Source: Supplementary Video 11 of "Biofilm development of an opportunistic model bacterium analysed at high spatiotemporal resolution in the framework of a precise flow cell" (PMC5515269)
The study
The authors built a flow cell with a removable glass coverslip and a widening channel, and used confocal microscopy to follow biofilms of the bacterium Pseudomonas putida OUS82 at 36 positions under four flow rates (0.1, 0.5, 1.5 and 4.0 ml/h per inlet).

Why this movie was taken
It shows one imaging window at the highest flow rate, 4.0 ml/h per inlet. The bacteria express GFP constitutively (green), so green marks cells, not the matrix around them. M9 medium with cassamino acids, 24 °C. Bacteria were let in without flow for 30 min from time zero, then medium flow was started. Z-stacks (16 slices, 0.78 µm apart) were taken every 10 min; the display is probably a maximum projection, but this is not stated. The position is probably 7a, in the widening part, but this is unsure. Window about 213 µm wide; scale bar 20 µm. Printed clock: 0 h 10 min to 11 h 40 min. In the paper's channel diagram flow runs right to left.

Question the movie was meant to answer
How do the amount and arrangement of bacteria on the glass change over time at this flow rate?

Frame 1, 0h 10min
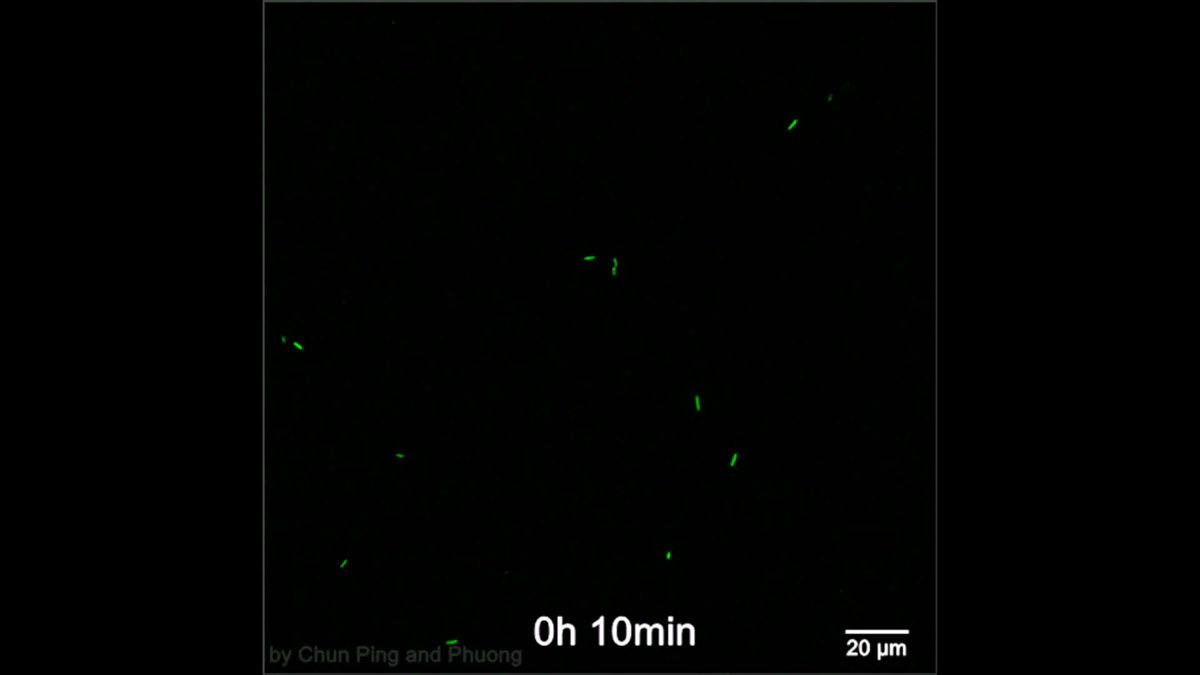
Pseudomonas putida is founding a population on glass, and at 10 min it is still in the attachment phase, before medium flow begins at 30 min. This rod-shaped soil bacterium swims with a tuft of polar flagella. In other work, it anchors first by a pole and then along its side, using the large surface adhesin LapA, which stays on the cell while cyclic-di-GMP is high and is cut loose by the protease LapG when that signal falls. Attached cells then divide into clonal microcolonies, and some leave again. Once flow starts, it will bring nutrients and oxygen and carry away unattached cells, while its shear pulls on attached ones. The experiment asks how arrival, growth, movement and loss balance at the highest flow rate. GFP is constitutive, so it reports cells but not the matrix.

For now the surface is almost bare: about a dozen cells, roughly one per 3,700 µm², lie mostly singly and point in varied directions, as expected without flow to align them. Two rods joined end to end are probably sisters finishing division. The shortest spots may be cells standing on one pole. One time point cannot show which cells are firmly attached and which are only visiting.

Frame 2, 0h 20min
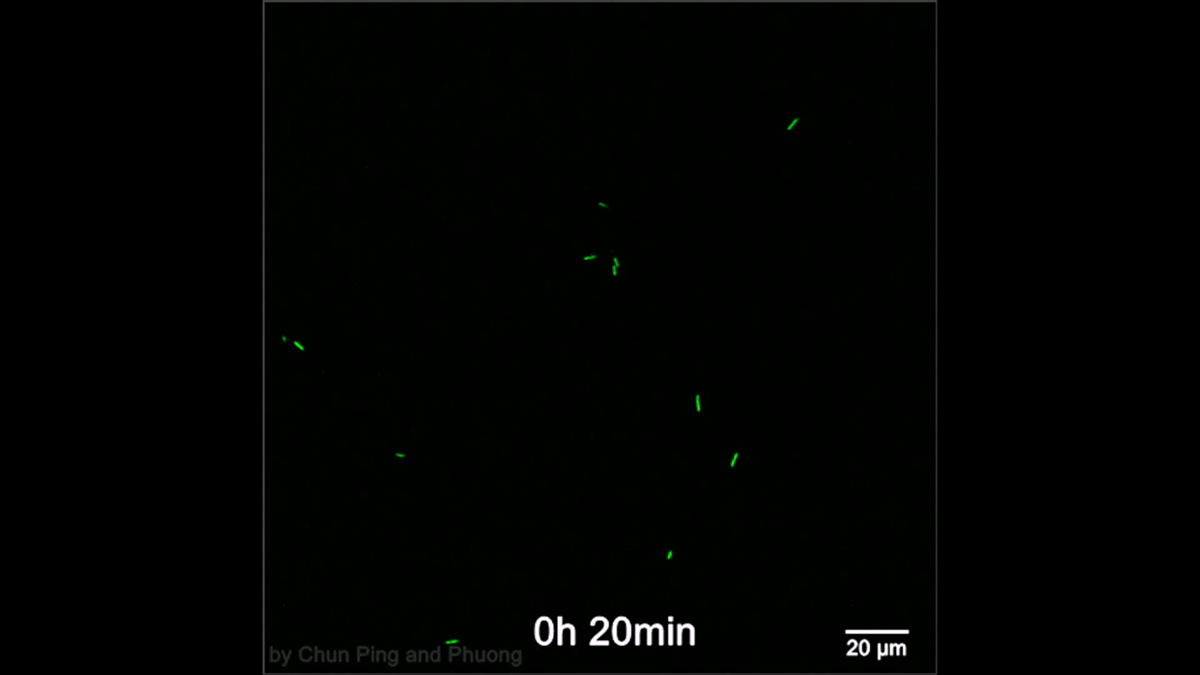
The cells are sorting into holders and visitors while the medium is still not flowing. Ten of the twelve cells or pairs seen at 10 min keep their positions, and nearly all keep their angles, so they are already held to the glass, probably by LapA; drifting or swimming cells would not stay put for ten minutes. Two cells have gone, a short one that may have stood on its pole and a rod that appeared to lie flat, while one rod has appeared above the central group. With the pump still off, shear from medium flow cannot explain these losses. Weak, reversible contact, perhaps ended by flagellar motion, is more likely. The newcomer could be a fresh arrival or one of the lost cells resettled, since cells can swim far between images.

Arrival and departure thus roughly cancel, and no division is clear. The joined pair remains together, slightly more offset, consistent with sisters separating. One short spot now looks a little longer and tilted, perhaps a pole-attached cell tipping over.

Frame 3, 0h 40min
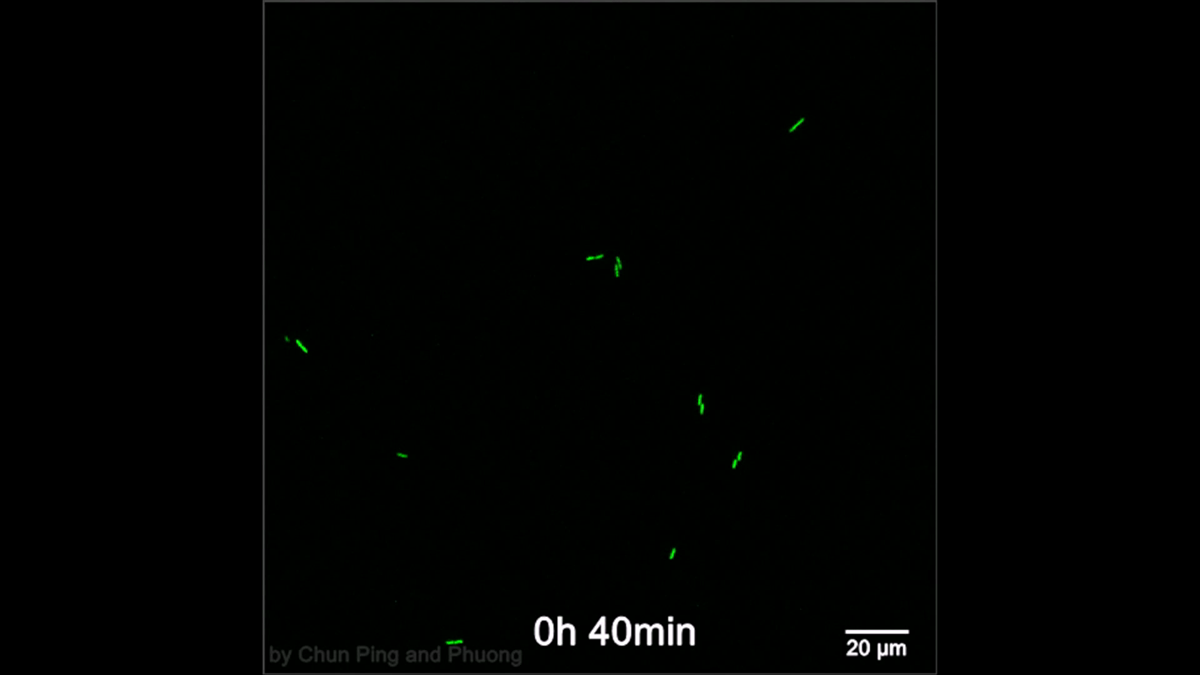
The attached founders are now multiplying on the glass, and growth has begun to outweigh arrival. Two rods in the lower right half have each become two shorter rods, slightly out of line, while the rod beside the central pair now shows a gap at its middle, as does, less clearly, the lowest cell. These are probably sisters separating after septation; because both ends are held to the glass, elongation likely makes them buckle and slip past each other. The earlier joined pair overlaps further, supporting its reading as sisters. Other rods have lengthened, probably nearing division on amino-acid-rich medium.

Flow should have run for about ten minutes, yet all ten older sites persist and the rods have not turned to a common direction, so adhesion withstands this shear so far. Only the recent arrival above the centre is gone, fitting weak attachment, though whether flow removed it or it swam off is unclear. The tilted short cell is longer, from growth, further tipping, or both.

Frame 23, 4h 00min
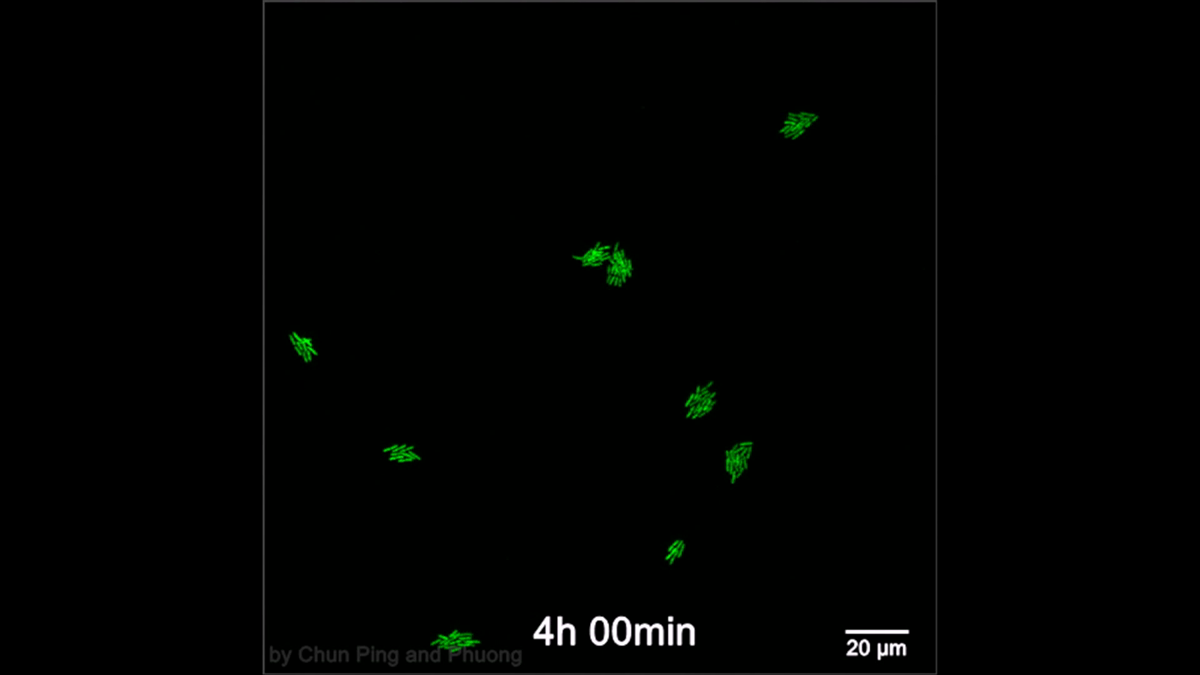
The nine remaining founders have each grown into a compact, probably clonal microcolony, so division, not arrival, now sets the population. Every cluster sits on a founder's site, and no new colony appears on the glass between them. The upper of the two right-hand pairs has gone from two cells to roughly twenty in 200 minutes, about one doubling an hour. The founder below that pair has yielded only about nine or ten, and the far-left one lagged too; slower growth or loss of daughters could explain this. The faint short cell beside the far-left rod was gone by 1h 10min, probably detached, though it may have moved.

Daughters slide alongside each other rather than forming chains, packing into patches of roughly parallel rods. Adhesion and crowding probably drive this, since the patches keep different orientations and show no shared downstream trail. Most still look one layer thick, but the two central colonies now meet, and overlapping rods there may be early stacking.

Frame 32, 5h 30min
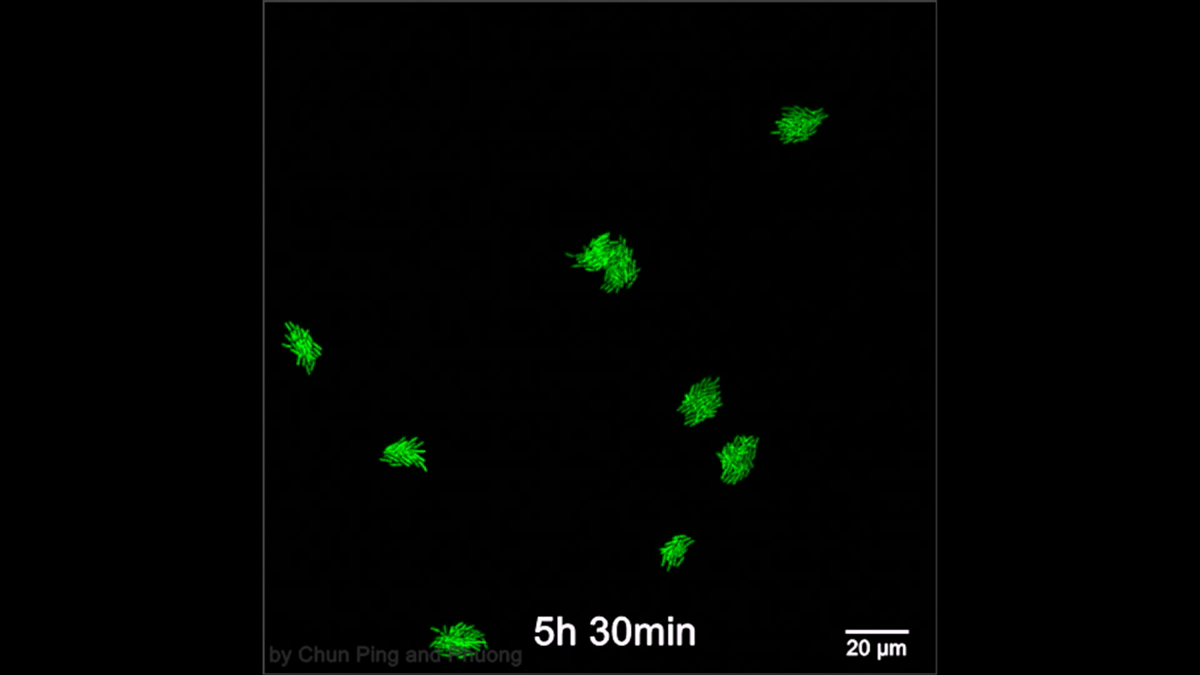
The microcolonies keep growing from within, each spreading outward over the glass as its cells divide. The two right-hand colonies have roughly doubled their footprints in 90 minutes. Gaps between their rods have also filled, so cell number has probably risen by more than the area shows. The colony below them has nearly tripled its footprint, so its small size more likely reflects a late start or early losses than persistently slow division.

Growing rods push on neighbours held by adhesion, and this probably makes the outer cells splay, as in the lower-left and bottom colonies. The lower of the right-hand pair loses its protruding tip between 5h 00min and 5h 20min and becomes more compact, by rearrangement or loss of a cell. The central colonies now share a broad front. Stacking is likely there but unproven, since signal rises across all colonies together, perhaps from imaging.

One rod near the bottom edge at 5h 00min is soon gone, so arrivals still found no new colony, and no downstream elongation is evident.

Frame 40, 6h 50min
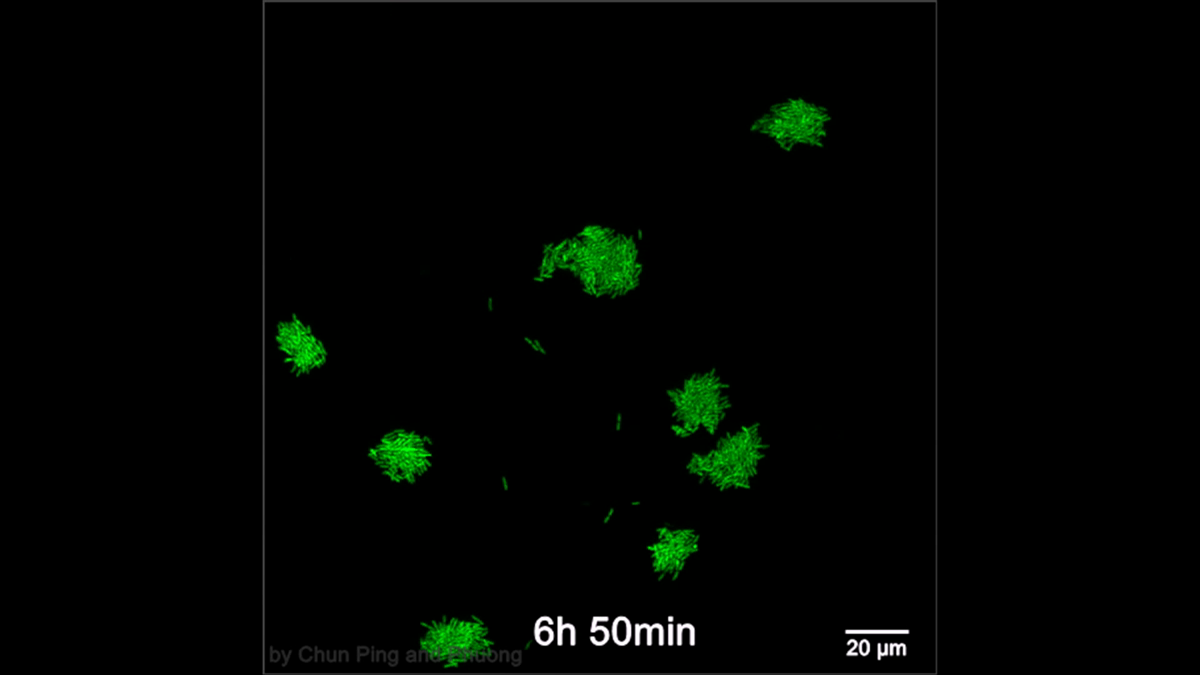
The biofilm now recruits new founders as well as expanding its old microcolonies. A rod that settles below the central colony by 5h 40min stays, splits into two by about 6h 10min and is now a small overlapping group of three or four. At least three later arrivals also hold their places, one visibly lengthening, so settlement is succeeding where earlier arrivals were lost. Other visitors still vanish within one or two images. The settlers are probably shed from established colonies here or upstream, though GFP cannot reveal their origin.

The central colonies have merged, filling the notch between them. Their left edge put out a loose cluster by 6h 00min, too quickly for division alone, so cells probably shifted, partly detached or joined from elsewhere. The right-hand pair and the top colony later gain lobes on the same side. If flow runs right to left, this is the first hint of downstream spreading, but shared direction is not proof of shear, and the settlers themselves point in varied directions.

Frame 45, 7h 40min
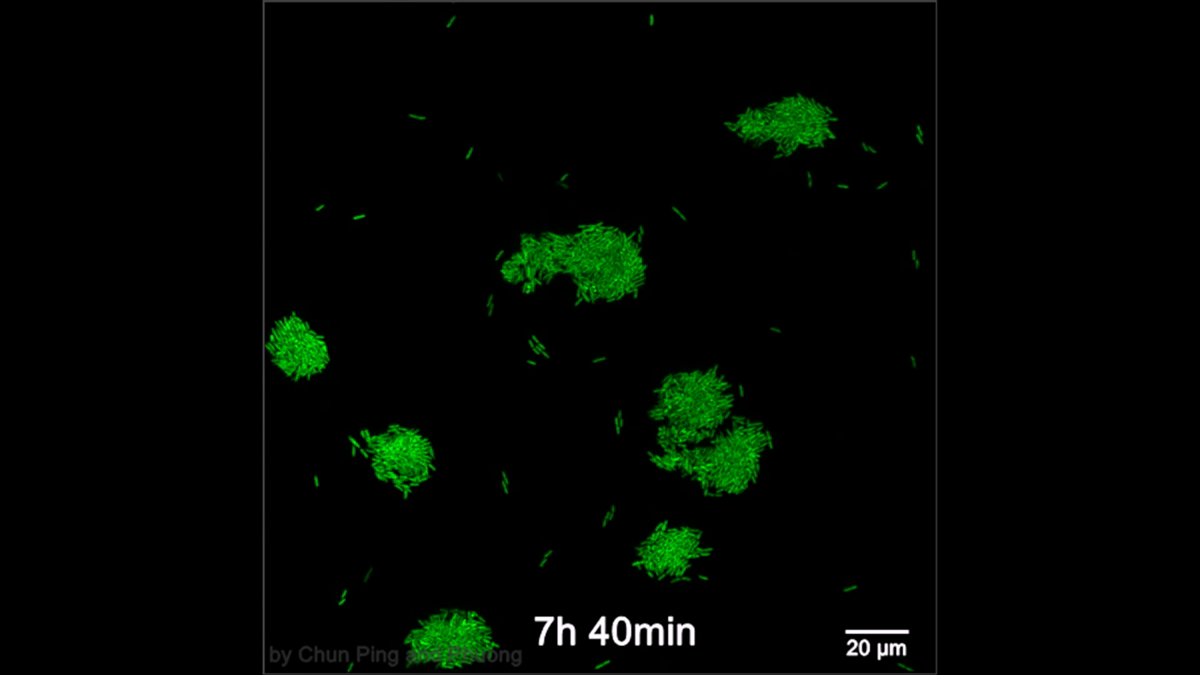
Recruitment has now sped up sharply, and single cells are founding new groups across the glass. Isolated cells or groups rise from about seven to over thirty in 50 minutes, many appearing after 7h 20min. Most newcomers seen by then stay. Older settlers are already dividing: four single rods between the colonies have become pairs or trios, and the earlier small group has about five or six cells. Settlers also land to the right of the colonies, so if flow runs right to left, many probably came from upstream, shed by mature colonies there.

The central and top colonies extend their tails roughly 10 µm on the same side, and the right-hand pair's lobes meet by 7h 40min. The central tail changes shape every ten minutes, too fast for division alone, so its cells are probably loosely held and being dragged, moving or exchanged. The shared direction strengthens the case for downstream shear. Yet the far-left and bottom colonies stay compact, so local cohesion or colony thickness may also matter.

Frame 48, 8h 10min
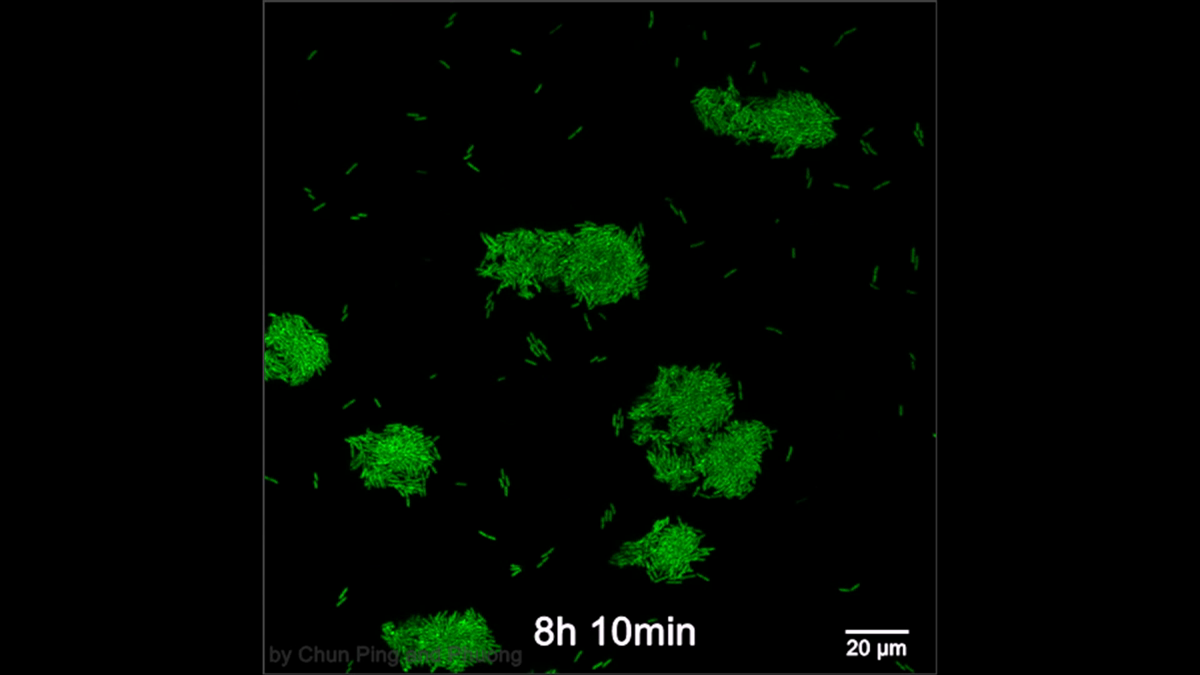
The colonies now spread mainly from one side, including those that had stayed compact, so that compactness was a delay rather than lasting resistance. The far-left and bottom-edge colonies bulge to the left, and the colony below the right-hand pair draws out a pointed tail, whose tip advances about 4 µm between 8h 00min and 8h 10min. The central and top colonies advance another 7 to 10 µm on that side but barely move on the other. Division alone would not produce such bias or sudden tails. Shear probably draws out weakly bound cells once a colony is large or tall enough, although directed movement or capture of drifting cells could contribute. The tails stay loose and gap-ridden, while the central one also fills in.

Isolated cells and small groups have nearly doubled, to about sixty. Many earlier settlers become pairs or small clusters, so division adds to recruitment, though several faint visitors vanish within ten minutes.

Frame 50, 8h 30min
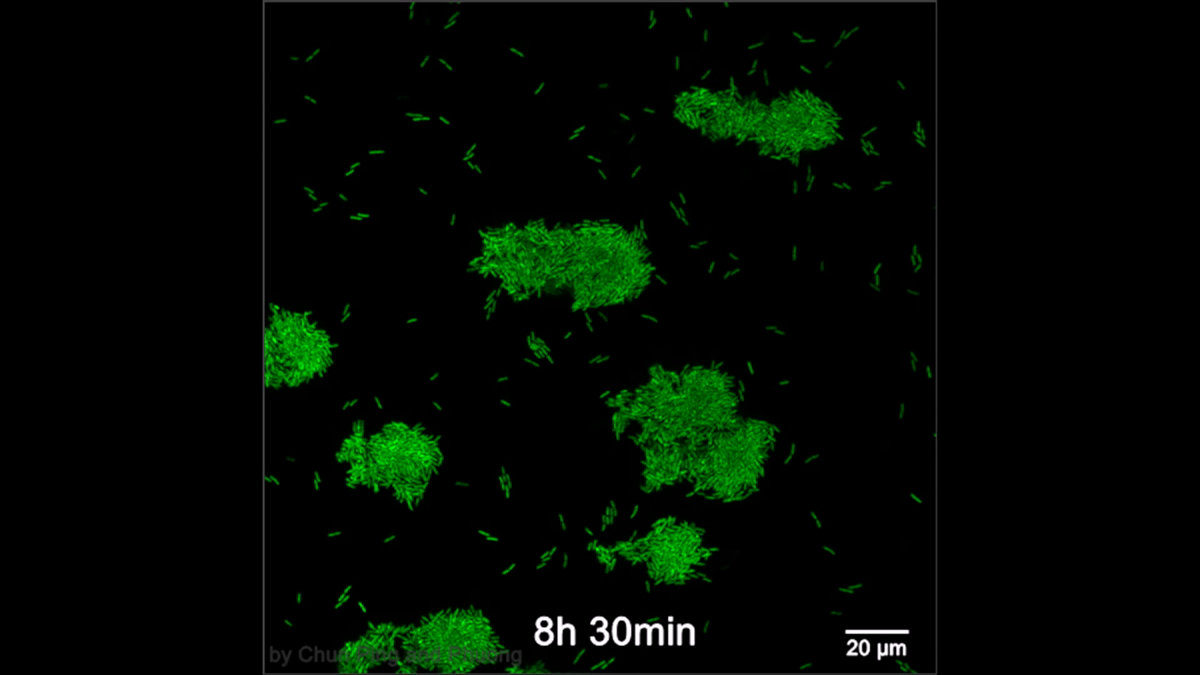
The biofilm is now partly redistributing biomass: cells leave the dense cores for loose lobes on the left, while the surface keeps filling with settlers. The bottom-edge colony's lobe advances about 12 µm in 20 minutes and stays tied to its core by a thin, gappy bridge. The tail on the colony below the right-hand pair stretches about 7 µm and narrows behind a small terminal cluster. Right-hand margins move only about a micrometre, so this is more than growth. Weakly joined cells are probably being pulled along by flow, and such necks are likely sites for shedding, though no tail has visibly broken off.

Lobes also absorb neighbours: a small settler group holds its place until the right-hand pair's upper lobe reaches it and merges. The central tail advances little but fills its gaps.

Scattered cells and groups rise to roughly ninety. Several new rods gather around the stretched tail, perhaps shed locally, but others land far from any colony. Attachment remains reversible: one small group of about three is largely gone by 8h 20min.

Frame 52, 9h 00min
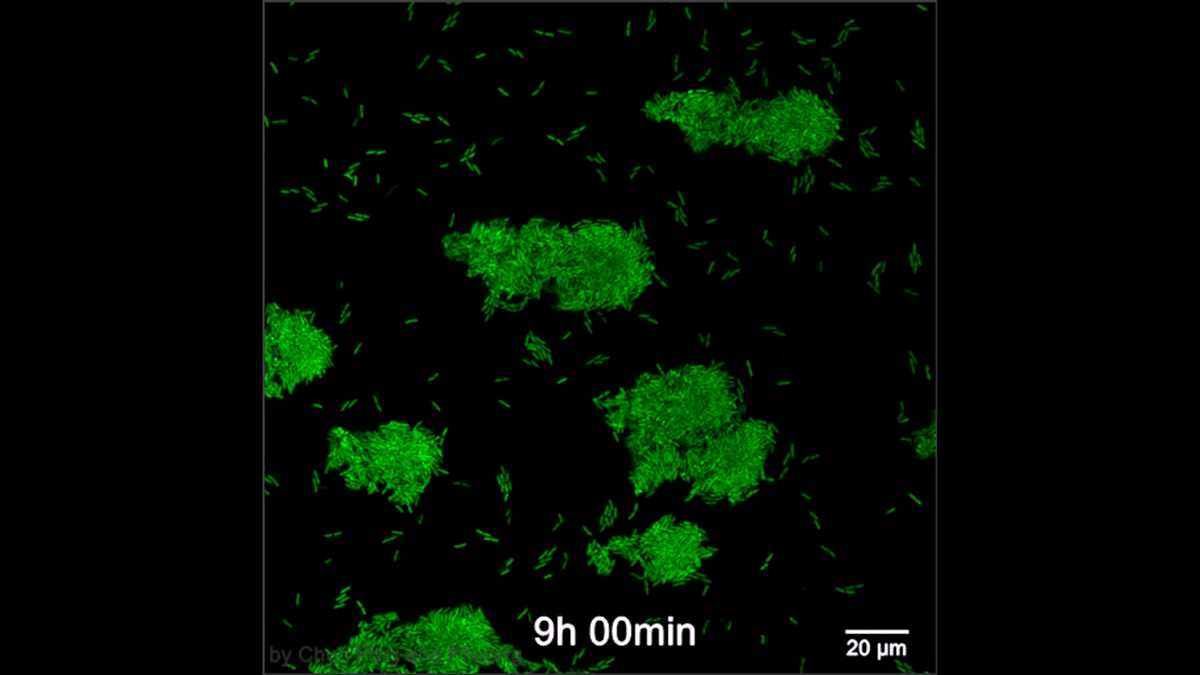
The biofilm is extending downstream in bursts, then strengthening its tails as cells fill them in. The top colony's tip thins forward by 8h 40min and then thickens, while the central tip hardly moves until after 8h 40min; both gain about 9 µm in all. The bottom-edge lobe advances about as far and its gappy bridge fills in. Division, incoming cells and drag probably all contribute. The narrow neck below the right-hand pair has stopped stretching and thickened, so it looks less like an imminent shedding site than I suggested.

A loose cell mass now enters at the right edge, probably the tail of a colony beyond the window, which would support right-to-left flow.

Settlers probably exceed a hundred; most keep their positions and varied angles, even as tails deform. Glass-bound cells therefore seem to resist shear better than cells held mainly by neighbours or matrix. The central colony has also reached the settlers at its lower left, absorbing them where they stood.

